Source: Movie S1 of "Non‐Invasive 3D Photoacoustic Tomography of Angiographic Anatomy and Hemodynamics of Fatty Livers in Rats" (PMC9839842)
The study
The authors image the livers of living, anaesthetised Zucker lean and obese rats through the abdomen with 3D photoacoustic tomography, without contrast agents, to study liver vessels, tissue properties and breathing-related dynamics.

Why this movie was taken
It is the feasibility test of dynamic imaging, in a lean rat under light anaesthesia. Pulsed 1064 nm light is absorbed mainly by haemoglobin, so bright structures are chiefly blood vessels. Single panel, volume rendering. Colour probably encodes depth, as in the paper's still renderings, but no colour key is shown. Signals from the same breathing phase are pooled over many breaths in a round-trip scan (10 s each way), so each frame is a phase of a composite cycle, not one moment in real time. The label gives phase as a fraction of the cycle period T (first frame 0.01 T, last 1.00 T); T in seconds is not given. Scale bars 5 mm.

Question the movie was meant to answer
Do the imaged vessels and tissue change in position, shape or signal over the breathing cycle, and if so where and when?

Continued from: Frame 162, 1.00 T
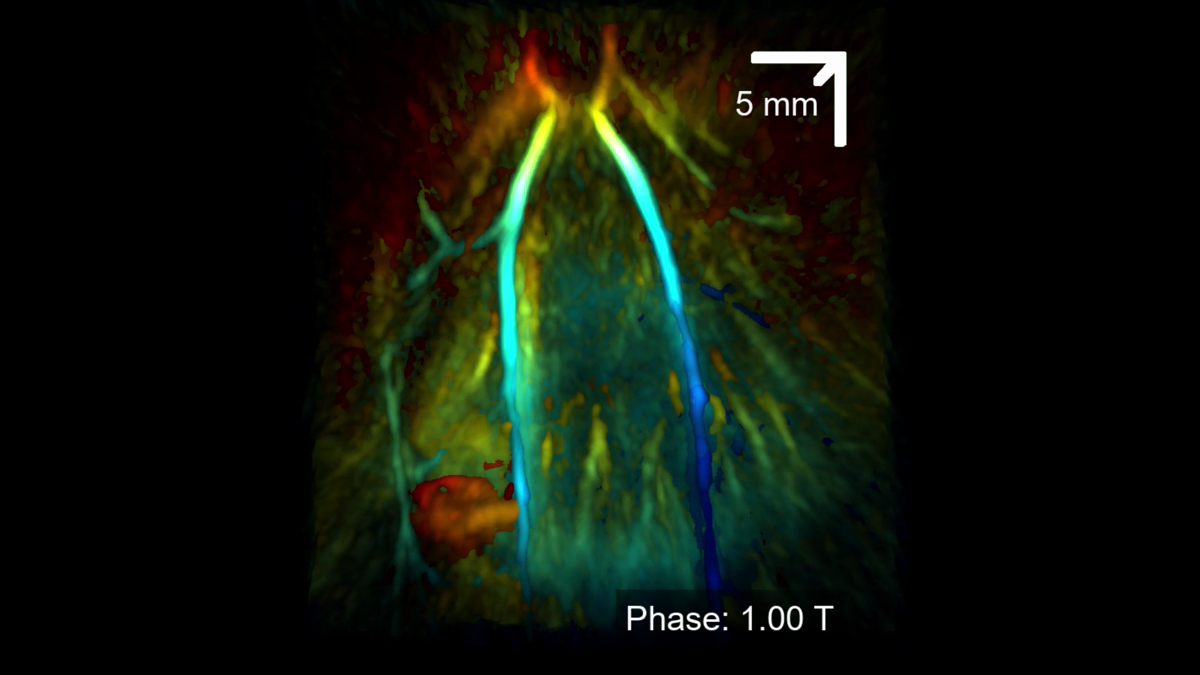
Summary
The upper abdomen makes one tailward-and-back excursion per composite breath and then rests. Haemoglobin absorption outlines two long trunks in the abdominal wall, probably cranial epigastric vessels. From 0.01 T their headward ends move tailward, to about 0.6-0.8 mm from the start at 0.31-0.36 T; the branched trunk's headward course also shifts about half a millimetre toward the midline. Depth codes slide by up to 2 mm along the headward trunks and change in the opposite sense along the tailward trunks, so the wall probably tilts. A deep patch, unidentified but perhaps liver, travels with the wall, about 1.2-1.6 mm tailward by 0.27-0.31 T, and starts back by 0.36 T. The wall follows from about 0.40 T, and both are nearly home by 0.53 T. During outward and return motion (0.11-0.19 and 0.40-0.43 T) the branched trunk doubles, and its side branch fragments and then recovers. From 0.53 to 1.00 T the trunks stay still to within 0.1-0.2 mm. A tailward push of wall and deep tissue followed by a long rest fits inspiration, recoil and an end-expiratory pause, a measurable part of the breath in anaesthetised rats (PMC5269405). That assignment is probable, but unproven without a stated phase zero.

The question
Largely answered for position. The trunks' headward ends leave their starting place from the first frames, are farthest at 0.31-0.36 T, are back by about 0.53 T, and match at 0.01 and 1.00 T. Motion is confined to roughly the first half of the cycle; in the trunks it is greatest near the ribs. Shape and apparent depth also change, seen in the shifted depth codes and the branched trunk's doubling. Deep tissue moves in the same direction and somewhat farther, but its outline also depends on overlap and display threshold, and it is not identified, so liver motion is probable rather than established. Signal changes in the side branch, tailward trunk ends and deep patch could come from pooling, overlap or threshold, so they do not show altered blood content. One composite cycle cannot show breath-to-breath variation.

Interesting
1. The deep patch seems to reach its extreme and turn back slightly before the wall, as if the diaphragm pushes the viscera and the wall follows. The lead is only about 0.05 T and the patch outline is imperfect, so confidence is low to moderate; tracking a named liver vessel in the volumes alongside an airflow recording would test it.

2. The wall appears to tilt, its headward and tailward depth codes moving in opposite senses while the trunks' tailward course barely shifts sideways. The sides differ: the branched trunk moves toward the midline and doubles, and an inner strand beside it strengthens during displacement, without an equal opposite. Posture, anatomy or uneven costal motion could explain this. I am moderately confident of tilt and unsure of the asymmetry; measured depths and repeats with the rat repositioned would help.

3. The side branch fades during displacement, returns at its old site by 0.46-0.53 T, and gaps again from about 0.93 T beside a still trunk. Misalignment or overlap probably explains the main loss; the late gap may be threshold crossing. A respiratory change in its blood volume is possible but unlikely. Ungated breath-hold scans and fixed-threshold signal measurements at each phase would separate these.

